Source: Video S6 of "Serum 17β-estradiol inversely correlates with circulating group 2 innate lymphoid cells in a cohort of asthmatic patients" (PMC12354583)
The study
The authors compare control (CTL) human neutrophil-like HL60 cells with plcg2 knockdown (plcg2kd) cells, and film signalling and migration responses to chemoattractants such as fMLP.

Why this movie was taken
It follows active Ras after fMLP is added. Top row, CTL; bottom row, plcg2kd. Cells express RBD-RFP (red), a biosensor that binds active Ras, so its position in the cell reports where active Ras is. fMLP was mixed with Alexa 488 (green) to show the stimulus arriving. Columns, left to right, appear to be red, green, transmitted light and merge. The dose is probably 10 nM (the paired movie uses 0.1 nM), but the legend's numbering is inconsistent. The printed clock runs from 0 to 1.667 min over 41 frames, about 2.5 s apart if evenly spaced. Printed scale bars are 10 µm (the legend says 5).

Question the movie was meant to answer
Does the distribution of the active Ras biosensor change after fMLP is applied, when and where, and does it differ between CTL and plcg2kd cells?

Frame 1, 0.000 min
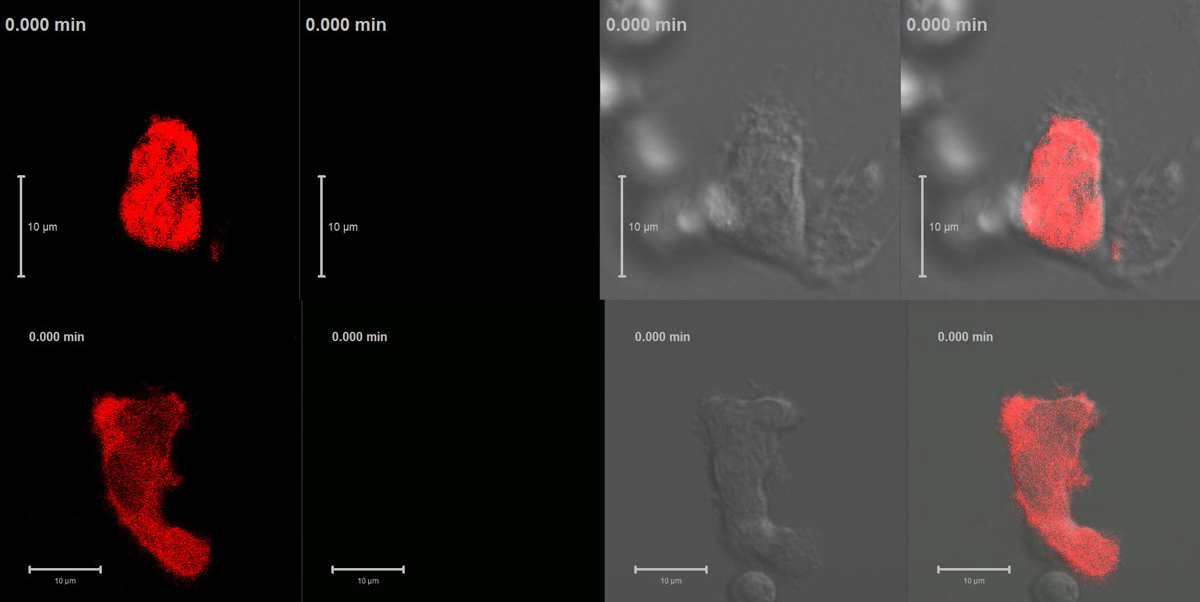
These neutrophil-like cells detect fMLP through formyl peptide receptors coupled to Gi. In neutrophils generally, released Gβγ helps activate Ras, which with PI3Kγ promotes actin assembly at the leading edge. Ras switches on when exchange factors load it with GTP and off when GAPs speed GTP hydrolysis. PLCγ2 could affect both sides: it cleaves PIP2 into IP3, which releases calcium, and DAG, and these messengers can regulate Ras exchange factors and GAPs. The knockdown asks whether losing PLCγ2 changes the size, place or duration of the Ras response. When Ras-GTP rises at the membrane, RBD-RFP should leave the cytosol and gather at the cell edge.

Neither cell has met the stimulus yet, since no Alexa 488 is detectable. The CTL cell holds RBD-RFP mostly through its body, with darker patches that are probably nucleus or organelles and no continuous rim, though near-saturated signal could hide a weak one. The plcg2kd cell is already elongated and irregular, with more biosensor at one corner of its broad end and in its rounded opposite end. That may reflect basal Ras activity or simply thicker cytoplasm. Both cells are adherent and spread, so they are unstimulated by added fMLP but not necessarily quiescent.

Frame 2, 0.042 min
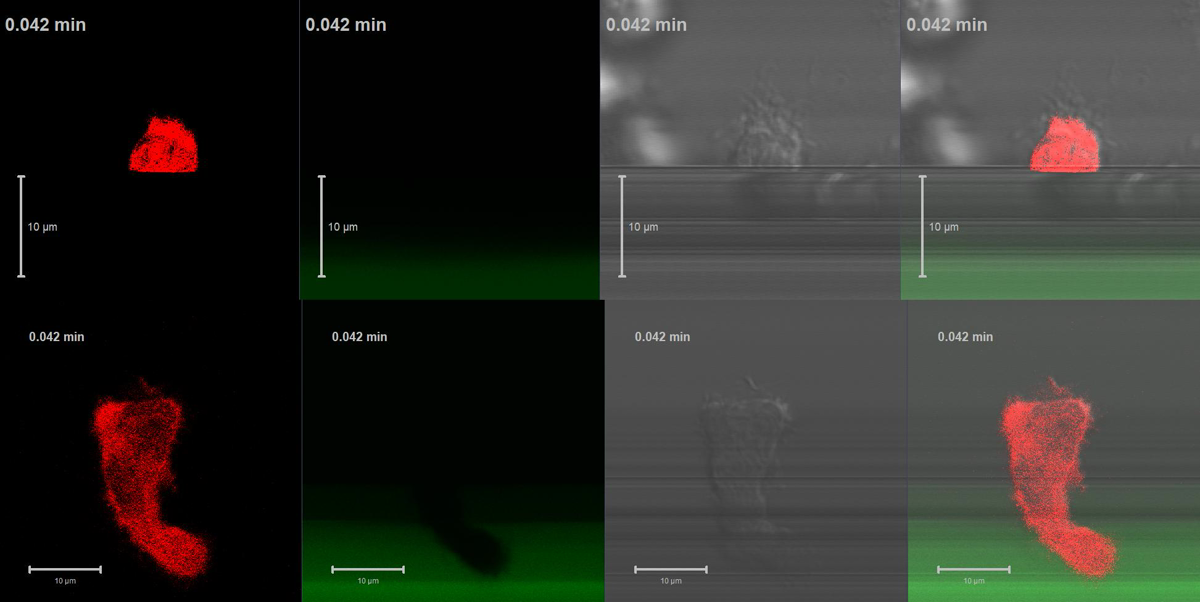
FMLP is just reaching both cells, and neither shows a readable Ras response yet. Alexa 488 first appears partway through this frame. Because the laser scans line by line, its brightening toward the last lines probably records the stimulus arriving over time rather than a standing gradient. The plcg2kd cell's narrow end stands out as a dark silhouette because its intact membrane excludes the dye. The dye marks the added solution, not fMLP bound to receptors. Receptor, Gi and Ras exchange-factor activation generally take seconds, so little translocation is expected yet.

In the plcg2kd cell, RBD-RFP remains spread through the body with no continuous rim. A thin process at its broad end, already present in transmitted light before addition, now carries visible biosensor. That region was scanned before dye was detectable, which suggests basal ruffling rather than a response. The CTL cell's biosensor ends at a flat edge where transmitted light is also disrupted, so the addition probably knocked it out of focus mid-scan; its Ras state cannot be judged here.

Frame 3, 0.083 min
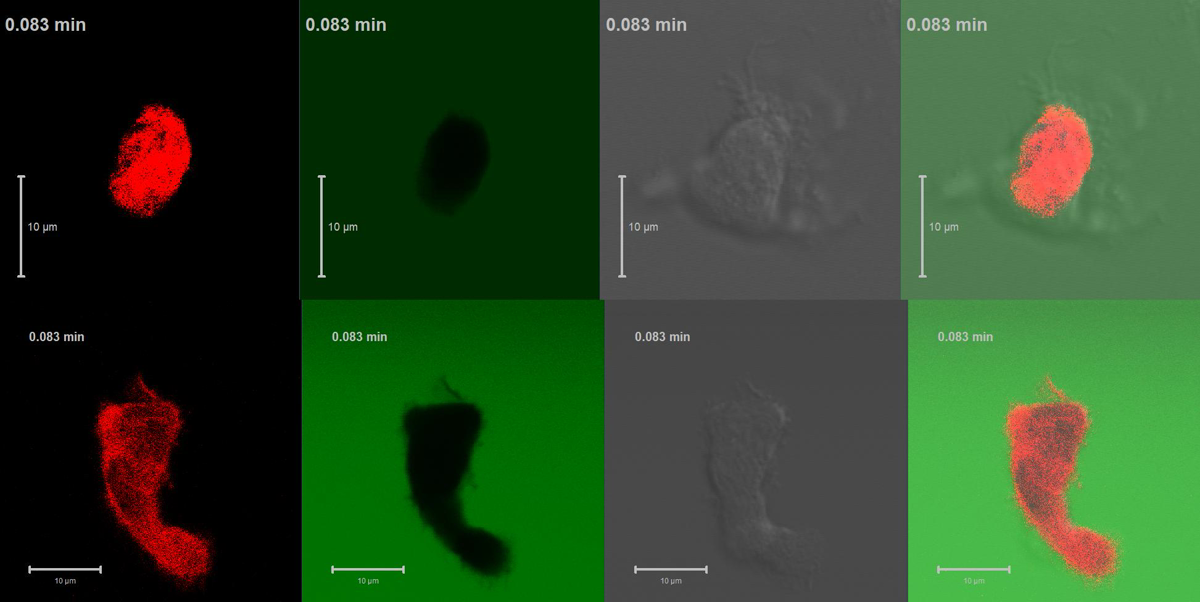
Both cells are now surrounded by stimulus, so their receptors should be engaging fMLP, but Ras activation is not yet clear. Alexa 488 is even around the CTL cell and still brightens slightly down the scan around the plcg2kd cell, supporting the earlier reading that the brightness step was arrival time rather than a lasting gradient. A roughly uniform stimulus would be expected to activate Ras around much of the edge first.

In the plcg2kd cell, RBD-RFP has thinned in parts of the body and looks slightly stronger along some margins. This could be the first biosensor leaving the cytosol, but the rise at the edge is very small, and a focus shift exposing the nucleus or organelles would look similar. Its thin process persists and excludes dye, confirming a membrane-bound extension.

The CTL cell reappears as a smaller section, about 71 µm² against 97 µm² before fMLP, with dye showing through one end. Transmitted light shows a much broader spread margin around it, so this optical section probably cuts higher in the cell than before, above the thin adherent edge. RBD-RFP fills most of this section without a distinct rim, although near-saturation could hide one.

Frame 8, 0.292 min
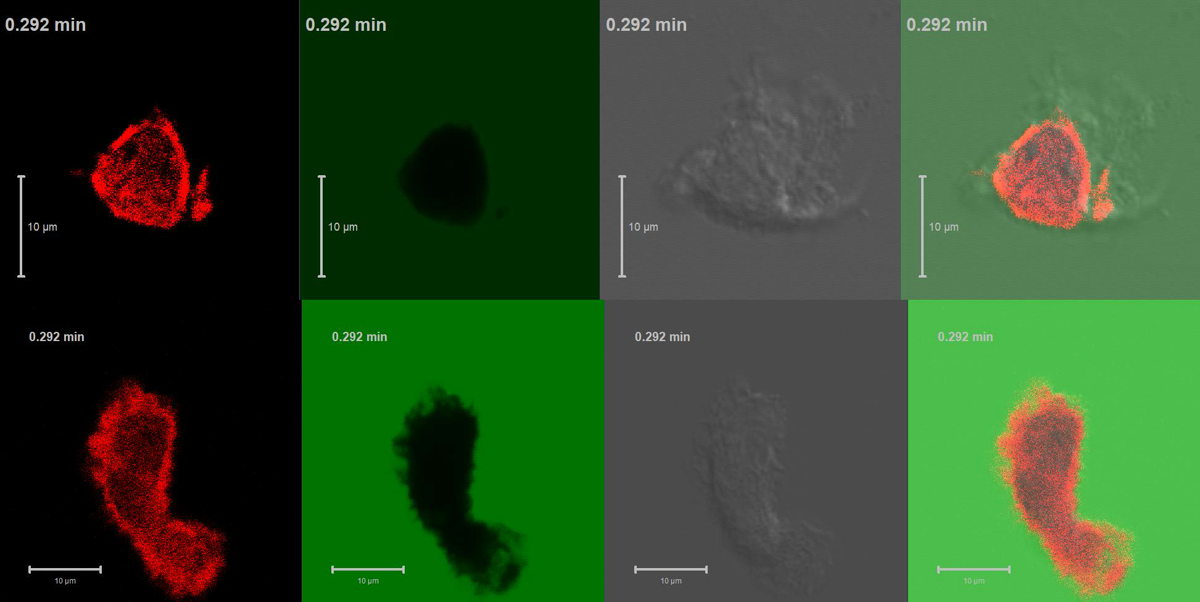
Both cells now show what looks like Ras activation around much of the edge, within about 15 seconds of fMLP arriving. In the plcg2kd cell the change is fast: around the broad end, RBD-RFP at the edge rises from about equal to the interior to 1.4 times it by 0.167 min, some 8 seconds after arrival, then holds, while the interior dims by roughly 15%. This is expected if biosensor leaves the cytosol for membrane Ras-GTP, and it strengthens the earlier tentative reading of the margins. The single thin process gives way to dye-excluding ruffles at the broad end, then along one flank and at the narrow end, so actin-driven protrusion is probably following receptor signalling. These folded edges also hold cytoplasm, which may exaggerate their signal.

The CTL cell builds its rim more gradually. A mid-scan jump at 0.167 min shifts the section, so its true onset is uncertain. At 0.208 min the rim is clear on only part of the edge; by 0.292 min it runs round most of it at about 1.5 times the interior, which dims by a quarter while section area barely changes. That steadiness favours real translocation over focus. The separate RBD-RFP patch growing beside it is probably part of the spread margin or a ruffle entering the section.

Substantial loss of PLCγ2 therefore does not appear to prevent initial Ras activation; any difference may lie in its duration or confinement.

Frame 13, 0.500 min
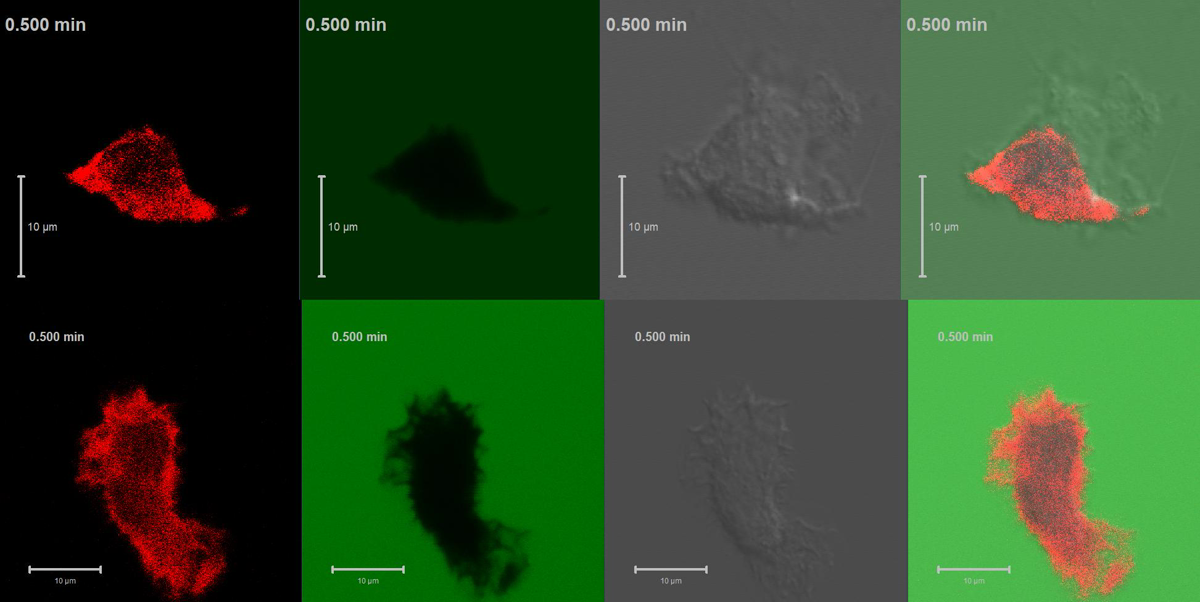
Ras activation at the CTL cell's edge keeps building to about 0.417 min, roughly 22 seconds after fMLP arrived, and both cells still carry a broad response. The CTL interior loses about a third of its remaining RBD-RFP while the edge band reaches about 2.4 times the interior. By 0.500 min the rim thins and breaks along one side, and biosensor is strongest in two opposite, dye-excluding extensions. One grows as a point; the other forms as the neighbouring patch joins the body by 0.417 min, indicating that it belonged to this cell. The interior stays cleared, so biosensor is not visibly returning to the cytosol. The pattern is better read as Ras-GTP beginning to favour protrusions than as shutoff, though thick tips or slight focus drift could contribute.

In the plcg2kd cell, RBD-RFP still outlines most of the body at about 1.3 times the interior, and dye-excluding ruffles lengthen along one flank and at both ends. Whether it will shut off more slowly is not yet visible. That is the expectation to watch: in other HL60 work, knocking down the calcium-promoted Ras GAP CAPRI gives a stronger, non-adapting Ras response (PMC9630474), and losing PLCγ2 could reduce CAPRI's calcium input. Neither calcium nor CAPRI is shown here.

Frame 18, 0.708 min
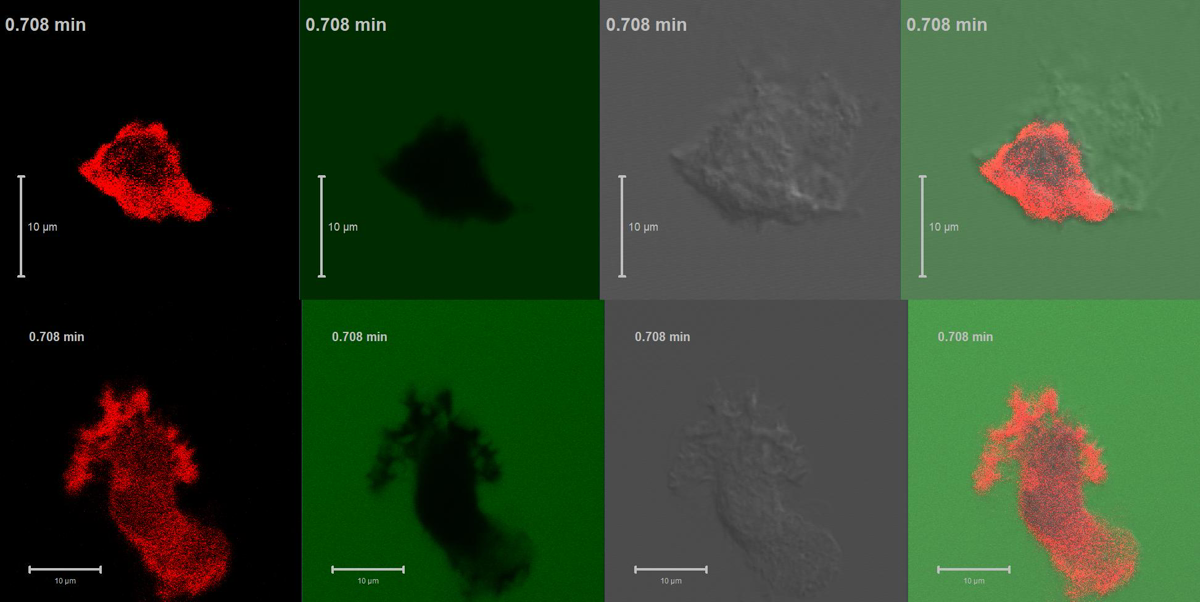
Ras activity appears to be reorganising from a general edge response into protrusion-linked zones, most clearly in the plcg2kd cell. Its broad end builds branched, dye-excluding ruffles on the original flank and then the opposite one. RBD-RFP becomes strongest in these folds while the body loses its outline. The narrow end's ruffles smooth into a rounded end whose biosensor is mostly diffuse but brighter along its outer margin, so the cell may be starting to favour its broad end without having silenced the other. In neutrophils, Ras, PI3K and Rac reinforce actin assembly locally, which could sustain this; stacked membrane may exaggerate the signal. Alexa 488 also dims around this cell by about a third, so stimulus may be dispersing, although bleaching or focus could contribute.

The CTL cell keeps a strong edge response. Its rim thickens and lobes appear along one margin, with edge contrast peaking near 0.625 min, about 35 seconds after fMLP arrived, at roughly 2.6 times the interior. By 0.708 min the interior has begun to refill and contrast slips to about 2.2, while the section stays the same size. This may be the first sign of Ras-GTP falling. Its thin distal tip also leaves the optical section. Without PLCγ2, the other cell can still localise Ras activity, at least partly.

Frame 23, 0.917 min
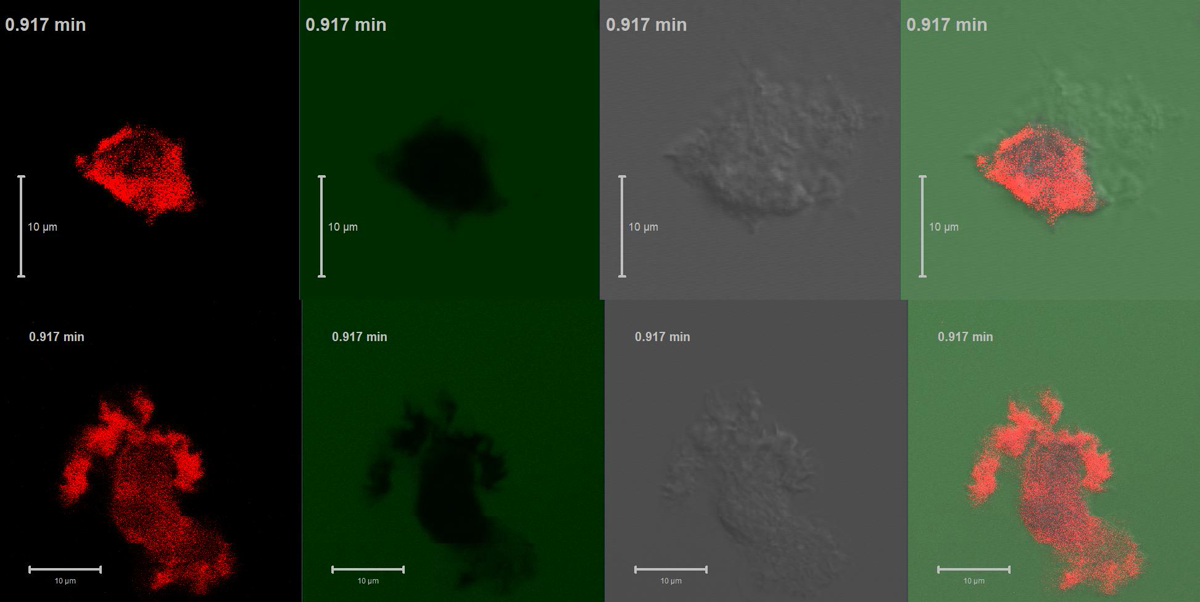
The CTL cell's edge response weakens and biosensor returns to its interior, while the plcg2kd cell maintains Ras activity in its protrusions. In the CTL cell the thick rim thins and fragments, its contrast falling from about 2.2 to 1.4 times the interior as the interior brightens by roughly 30%. Most of this happens while the section shrinks only slightly, so it fits falling Ras-GTP, as expected of the transient Ras response reported in HL60 cells (PMC9630474). The tapered extension draws in, a small spike grows from the margin, and the section is starting to lose its edges, so focus drift may add to the fall. The thin spread margin remains outside the section, so Ras activity there is unseen.

In the plcg2kd cell, the fine branches at the broad end merge into thicker, dye-excluding folds. RBD-RFP stays concentrated there, well above a dimming body, and by the end also forms a band across the broad end between them. Local Ras, PI3K and actin feedback is a plausible cause, though folded membrane and cytoplasm could exaggerate the signal. The signal persists although Alexa 488 keeps dimming around this cell, but the dye does not directly report receptor occupancy.

The narrow end becomes lobed and dimmer, keeping a few bright patches. Dye increasingly shows through its silhouette while transmitted light still shows it spread, so it is partly leaving the optical section and its Ras state is uncertain.

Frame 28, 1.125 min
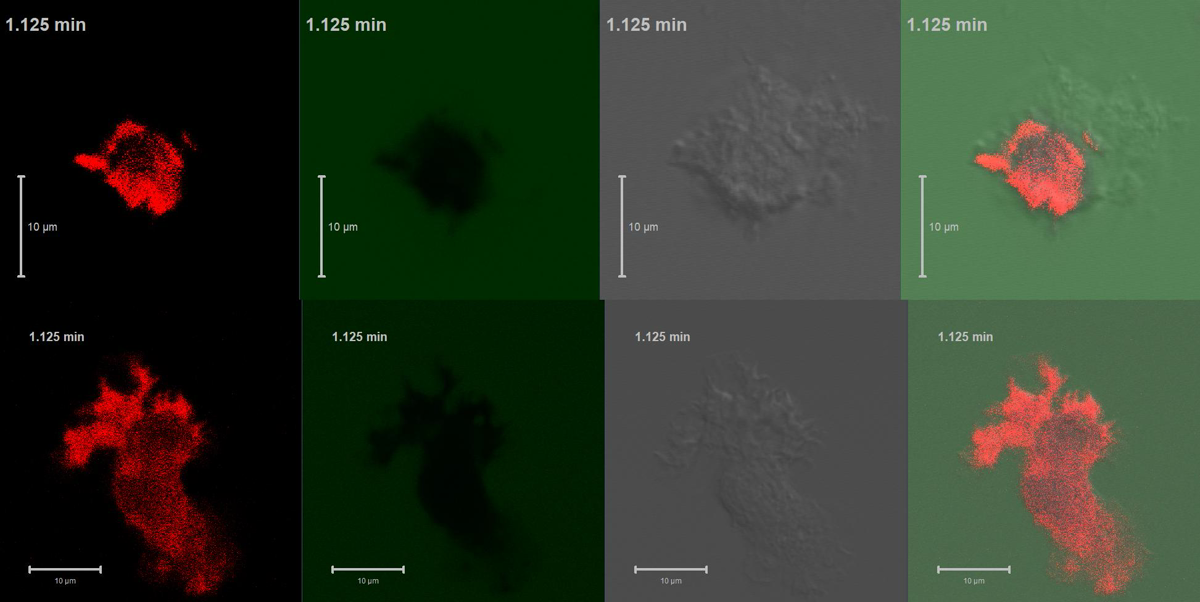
Ras activity stays high at the plcg2kd cell's broad end, while in the CTL cell biosensor gathers in a few edge patches at a level of the cell that is becoming hard to compare. In the plcg2kd cell, the separate dye-excluding folds gradually widen and join the body, forming a nearly continuous RBD-RFP-rich crown around a dimmer core, probably nucleus or organelles. The strongly labelled area grows from about 58 to 69 µm². The long flank fold draws closer while the opposite side sprouts short points. Ras–PI3K–actin feedback could sustain this, although the folds' thickness still inflates the signal.

The narrow end loses most of its bright lobes and fades, but dye now fills much of its silhouette while transmitted light still shows it broadly spread. It is therefore lifting out of the optical section rather than visibly retracting, and its weak signal is not good evidence of polarity.

The CTL cell loses its tapered corner early. From about 1.083 min, biosensor strengthens in a blunt process on the opposite side and along one margin as the interior clears slightly. Its silhouette shrinks and softens and begins to let dye through, so the section is probably rising toward the top of the cell. Local Ras activation therefore appears in both cells, but the sizes of their fronts cannot be compared.

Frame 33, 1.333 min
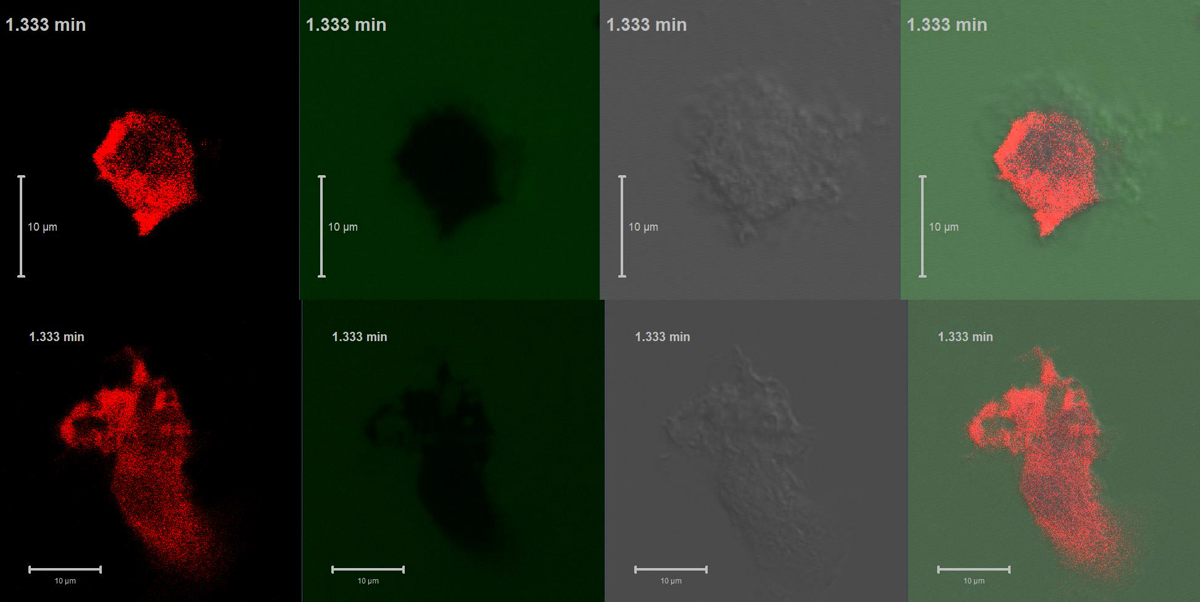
Ras activity stays concentrated at the plcg2kd cell's broad end, but the protrusive front is being remodelled. RBD-RFP remains enriched there, but its nearly continuous crown opens into separate folds and the strongly labelled area falls from about 69 to 41 µm². From about 1.208 min the flank fold curls into a loop around a pocket that contains Alexa 488, so this is outside medium partly surrounded by membrane, not a cleared patch of cytoplasm. In Dictyostelium, active Ras and PIP3 mark similar macropinocytic cups (PMC5154761); this could be one, but no closure is seen. The narrow end's far tip disappears from the fluorescence section, yet transmitted light still shows a spread footprint with a thin margin there. It has probably lifted out of the section rather than withdrawn, so Ras activity in that margin is unseen.

The CTL cell's biosensor and dye-excluding silhouette shrink until 1.292 min, and dye shows through the silhouette as if the section were grazing the top of the cell. The section then nearly doubles in area within one frame, too abruptly for regrowth, so a focus change restored the body. Once restored, RBD-RFP is strongest along one flank and in a pointed process, and weak along the opposite edge, so Ras activity still looks asymmetric in this cell. Its edge averages about 1.6 times the interior, well below its peak, though at an unmatched height.

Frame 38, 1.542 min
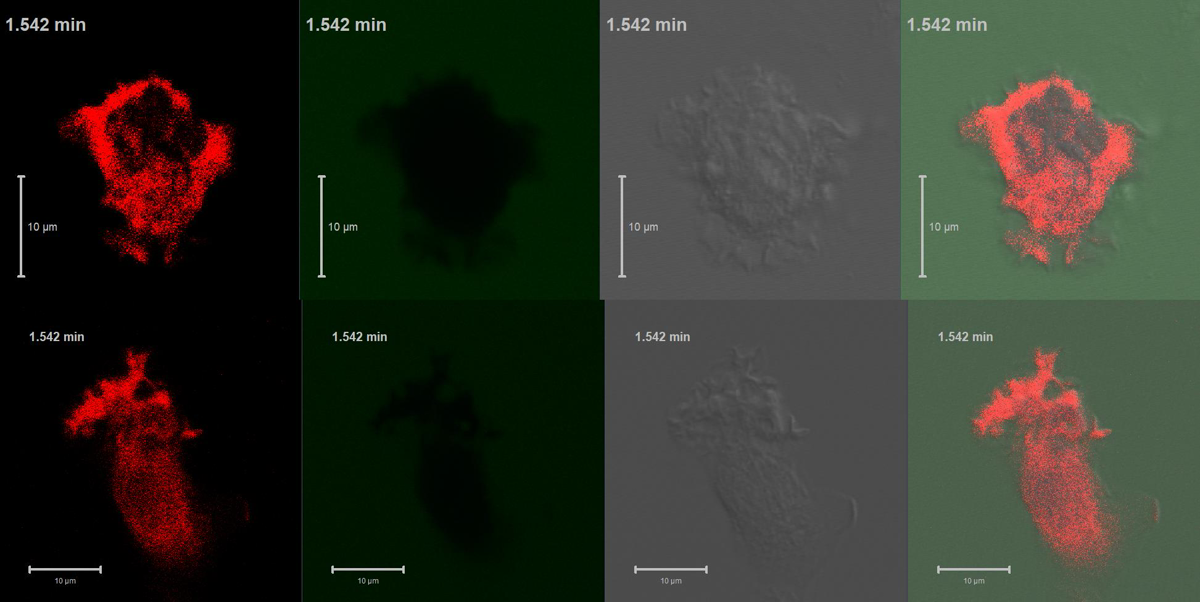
The CTL cell still has abundant RBD-RFP around its spread edge about 90 seconds after fMLP arrival, so its Ras response has probably not collapsed. A separate flank patch appears at 1.375 min and joins the body. Biosensor then extends around more of the margin, and further patches appear beyond one end as the interior clears. The section doubles in area, from about 93 to 195 µm², to match a transmitted-light footprint that was already broad, so it is probably sinking toward the adherent margin rather than the cell spreading this fast. Few pixels here are saturated, and the edge averages about 1.5 to 1.7 times the interior. This favours active Ras in the margin, but at a lower contrast than the peak before 0.7 min, and the change in focal height prevents a strict comparison.

The plcg2kd cell keeps Ras activity concentrated at its broad end. Its flank loop opens by about 1.417 min and its pocket rejoins the medium, so this fold did not complete a macropinocytic cup. The fold then thickens while a point lengthens on the opposite flank.

The other end of this cell is not inactive. From about 1.458 min transmitted light shows a thin sheet with a sharp, curved margin pushing out from the narrow end's flank, and a faint strip of RBD-RFP lies on that margin. The sheet is barely within the fluorescence section, so polarity toward the broad end is incomplete or cannot be judged.

